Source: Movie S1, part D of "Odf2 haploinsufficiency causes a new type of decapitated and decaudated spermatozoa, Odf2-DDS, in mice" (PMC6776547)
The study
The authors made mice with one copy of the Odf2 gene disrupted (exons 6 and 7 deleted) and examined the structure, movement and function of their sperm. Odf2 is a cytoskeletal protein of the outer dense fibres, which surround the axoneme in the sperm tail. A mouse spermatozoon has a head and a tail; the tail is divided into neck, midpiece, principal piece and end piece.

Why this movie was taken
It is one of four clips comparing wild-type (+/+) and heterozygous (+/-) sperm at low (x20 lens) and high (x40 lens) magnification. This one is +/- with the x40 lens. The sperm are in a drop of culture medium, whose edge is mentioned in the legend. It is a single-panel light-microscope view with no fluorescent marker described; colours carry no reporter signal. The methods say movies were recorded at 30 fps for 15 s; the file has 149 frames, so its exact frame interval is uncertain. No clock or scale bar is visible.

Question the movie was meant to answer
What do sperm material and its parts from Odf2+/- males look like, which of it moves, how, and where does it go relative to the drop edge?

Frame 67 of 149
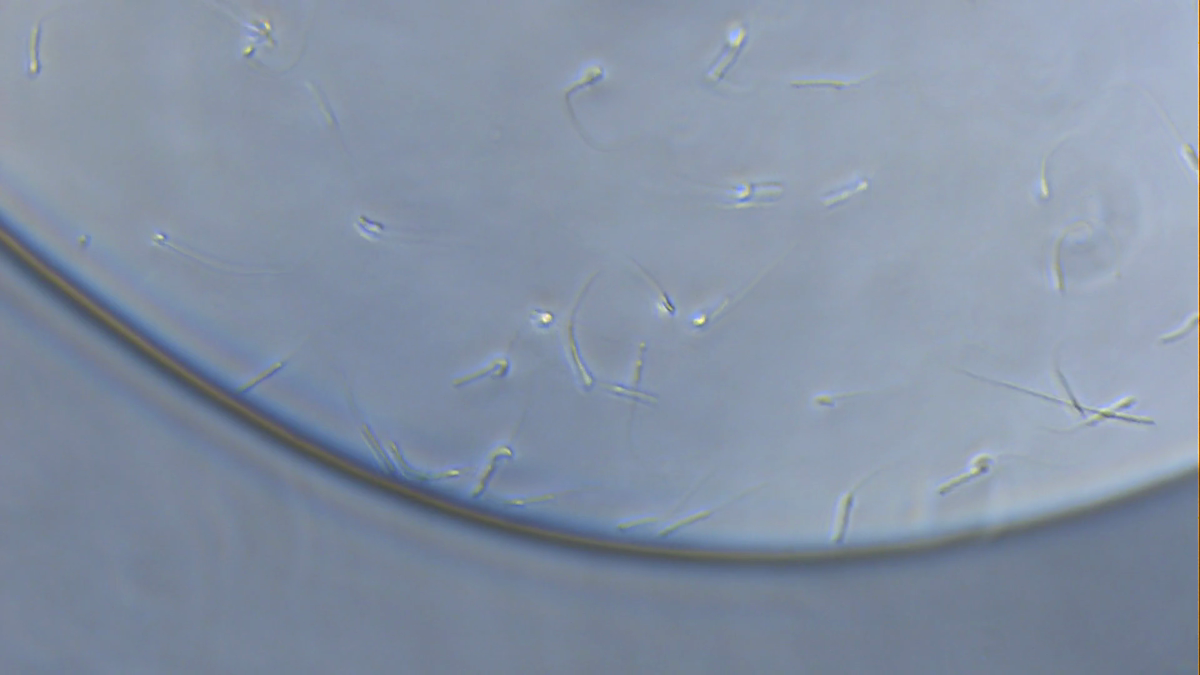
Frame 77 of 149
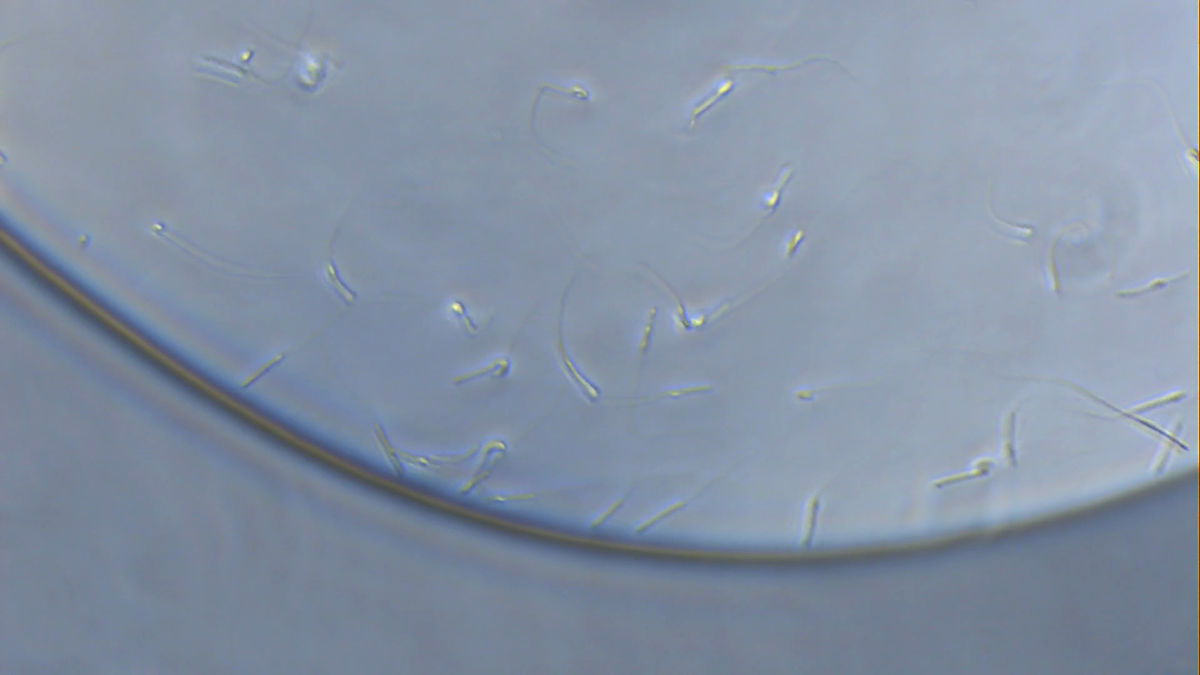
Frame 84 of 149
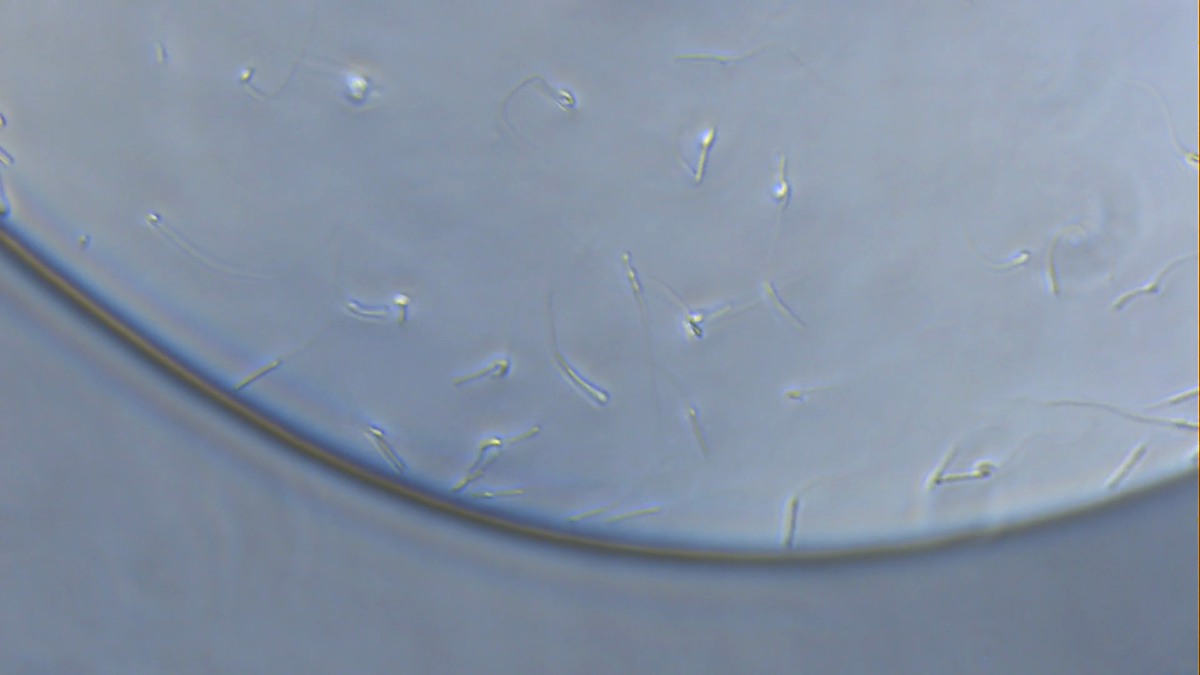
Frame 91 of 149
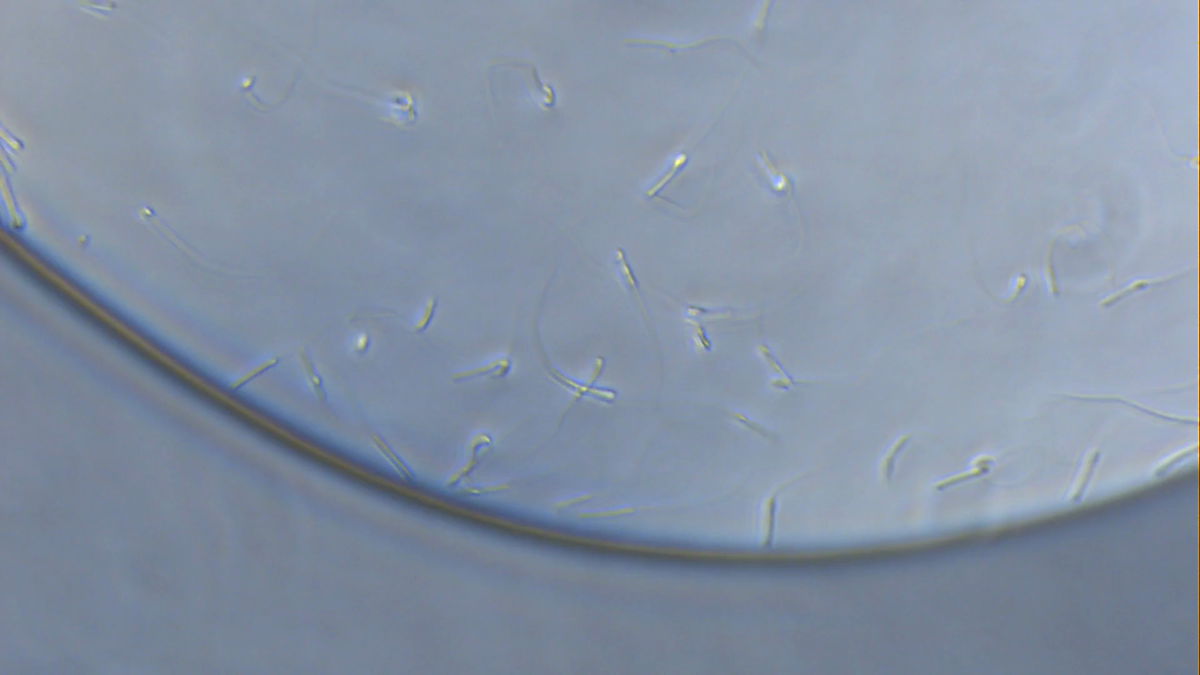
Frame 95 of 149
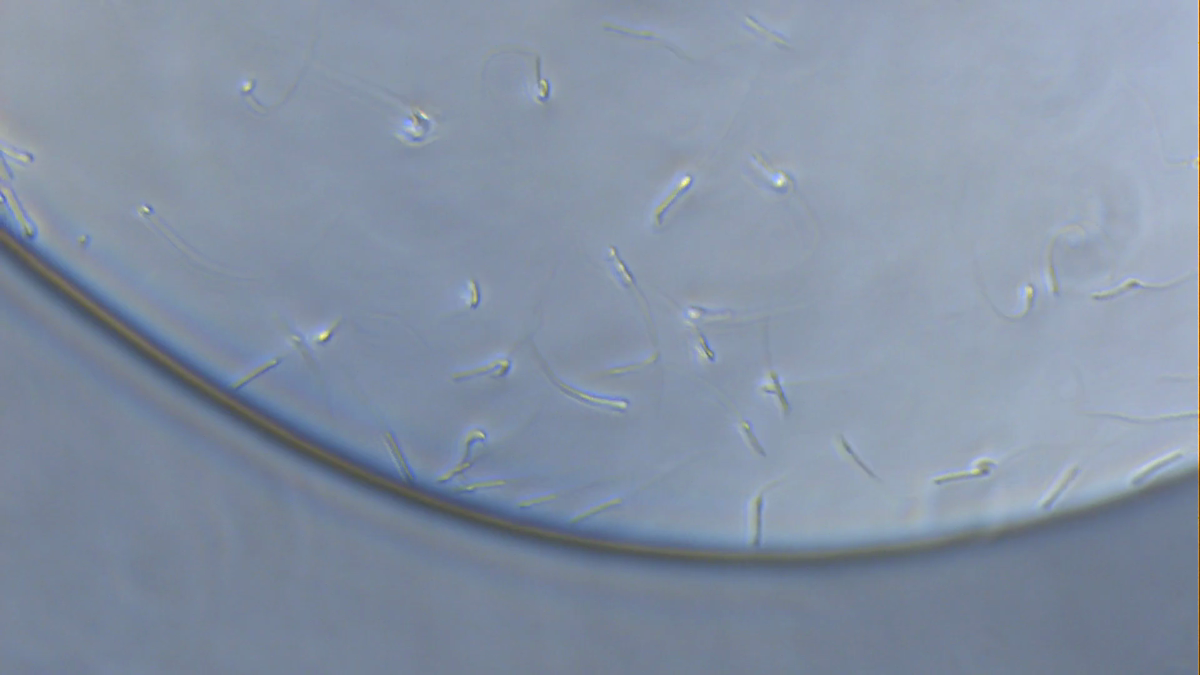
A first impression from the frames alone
The most compacted tails hold the straightest courses, while an extended tail circles. Seen in frames: the coiled piece keeps one general heading with its thread behind it, covering roughly ten rod lengths by eye. The compact knob-ended sperm also crosses most of the field. The unfolded curved long tail turns through about a full circle between frames 39 and 149 with modest net travel. Inference: a compact load at the front may act as a substitute head, adding drag or symmetry that steadies a headless tail. A fold may also silence the midpiece so that only a symmetric principal-piece beat drives the cell. Other knobbed pieces pivot in place and one long extended tail travels far, so this is a hypothesis from a few cells, not a rule.

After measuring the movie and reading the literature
One coiled sperm piece swims straight, perhaps rolling
In one drop of Odf2+/- sperm material a coiled piece swam almost straight while showing the same views again about every eight frames, as if rolling, but across 18 tracked cells compact pieces were no more often straight than extended tails (3 of 7 against 4 of 10).

The proposed rule comes out against: compact pieces are not the straighter class here. Straightness of at least 0.95 was found in 3 of 7 compact or knobbed pieces and 4 of 10 extended ones, with a hook-headed sperm drifting along the rim as the eighteenth track. Compact pieces also pivot in place; extended tails also travel straight, two of them slowly along the rim. One straight folded piece carries its knob behind it. The causal test, adding a load to headless tails, cannot be run on a movie.

The behaviours the reader saw are nevertheless real. In a field without drift, the coil covers 517 px net on a 530 px path and the knob-fronted piece 757 on 768, reaching the drop rim, while one curved extended tail covers 100 on 272 and turns about 290 degrees. The first two were tracked by hand waypoints, which favours smooth paths. Four of ten extended tracks were strongly curved, which is the part of the data that leans the reader's way.

One feature of the coil is worth keeping. Its views recur at lags of about 8, 17 and 25 frames, beyond 1000 shuffles for the whole track and its first half. The second half is not significant, a spectral fit gives 4.1 frames, and the score was devised after seeing the curve. The knob-fronted piece recurs weakly, below the shuffle maximum. Three other straight free movers, including a folded one, show essentially no recurrence, so rolling is not shown to be general. The circling tail shows none.

Rolling is established to straighten paths in normal mouse sperm, and non-rolling sperm circle (PMC4354980). That the coil truly rolls, and that this straightens it, is my inference; a beat-locked wobble could look the same, and so could several attached tails. The reader's other suggestion, a silent folded midpiece driven by the principal piece, has direct precedent in Odf4-/- hairpin sperm (PMC9941515), but in this movie folding alone does not separate straight from pivoting cells.

The source paper's motility figure pools cells by genotype, and its text and supplement, as far as read, do not sort paths by shape. The other three movies could not test the claim. What remains new is one coil in one drop: an ordinary mechanism possibly at work in an odd object, at low confidence.

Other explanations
1) Front load as a substitute head: ~10% as a general rule. For: coil and knobA lead with the mass. Against: 3-of-7 versus 4-of-10 count, knob at the rear in cell 17, pivoting compact pieces. The needed test, adding a load to headless tails, cannot be run here.
2) Folded midpiece silent, principal piece drives the cell: ~35% as a contributor. For: Odf4-/- hairpin sperm (PMC9941515) have immotile midpieces, motile principal pieces and move backward. Against: folding alone does not predict straightness, since hairpin 17 is straight and hairpin 19 pivots.
3) The coil is several attached tails: ~20%. For: stacked bars, at times a doubled trailing line. Against: halos double single lines. Attached trios can swim nearly straight (PMC4354980).
4) Surface tethering separates pivoting from travelling cells: ~50% as a contributor; pivoting cells stay in place, focal depth not measured.
5) Rim guidance: explains slow straight extended tracks at the rim (and perhaps the end of tail 13), not the coil or knobA.
6) Selection of conspicuous cells: very likely for the original contrast (2 straight front-loaded pieces against 1 circling tail).
7) Bulk drift or flow: rejected; static cells stay put and movers go in different directions.

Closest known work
Nearest, opened: PMC4354980, normal mouse sperm that roll go straight and non-rollers circle (correlation of orientation and circling in >50 cells); attached trio nearly straight. Same proposed mechanism; left as new is only a possible instance in a coiled piece from Odf2+/- males, n = 1.
PMC9941515 (opened): Odf4-/- hairpin flagella, immotile midpiece, motile principal piece, backward progression; differs in gene and has no comparison of straightness by shape in the passages read.
PMC2894780 (opened): Odf2 gene-trap chimaeras, bent tails with abnormal motility; no straightness by shape in the passages read.
PMC11809349 (opened by keyword, only abstract returned): simulations in which rotation makes asymmetric beats progressive.
Abstracts only: PMC8387022, PMC8249298, PMC5680276 (rolling, asymmetric beat and path shape), PMC8113191 (cargo caps slow sperm).

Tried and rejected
First bright-spot tracker lost knobA and the early coil; automatic linking fragmented the coil; hand waypoints with local refinement were used instead. A video-wide period was considered as an artefact: most tracks show no lag-8 peak. Repeat in the +/- low-power clip abandoned because shape is unresolved. Tests needed but not run: load addition, high-speed recording, a second observer's shape classes, a seeded search for other rolling coils. Whether the coil holds a head or several tails was not settled.

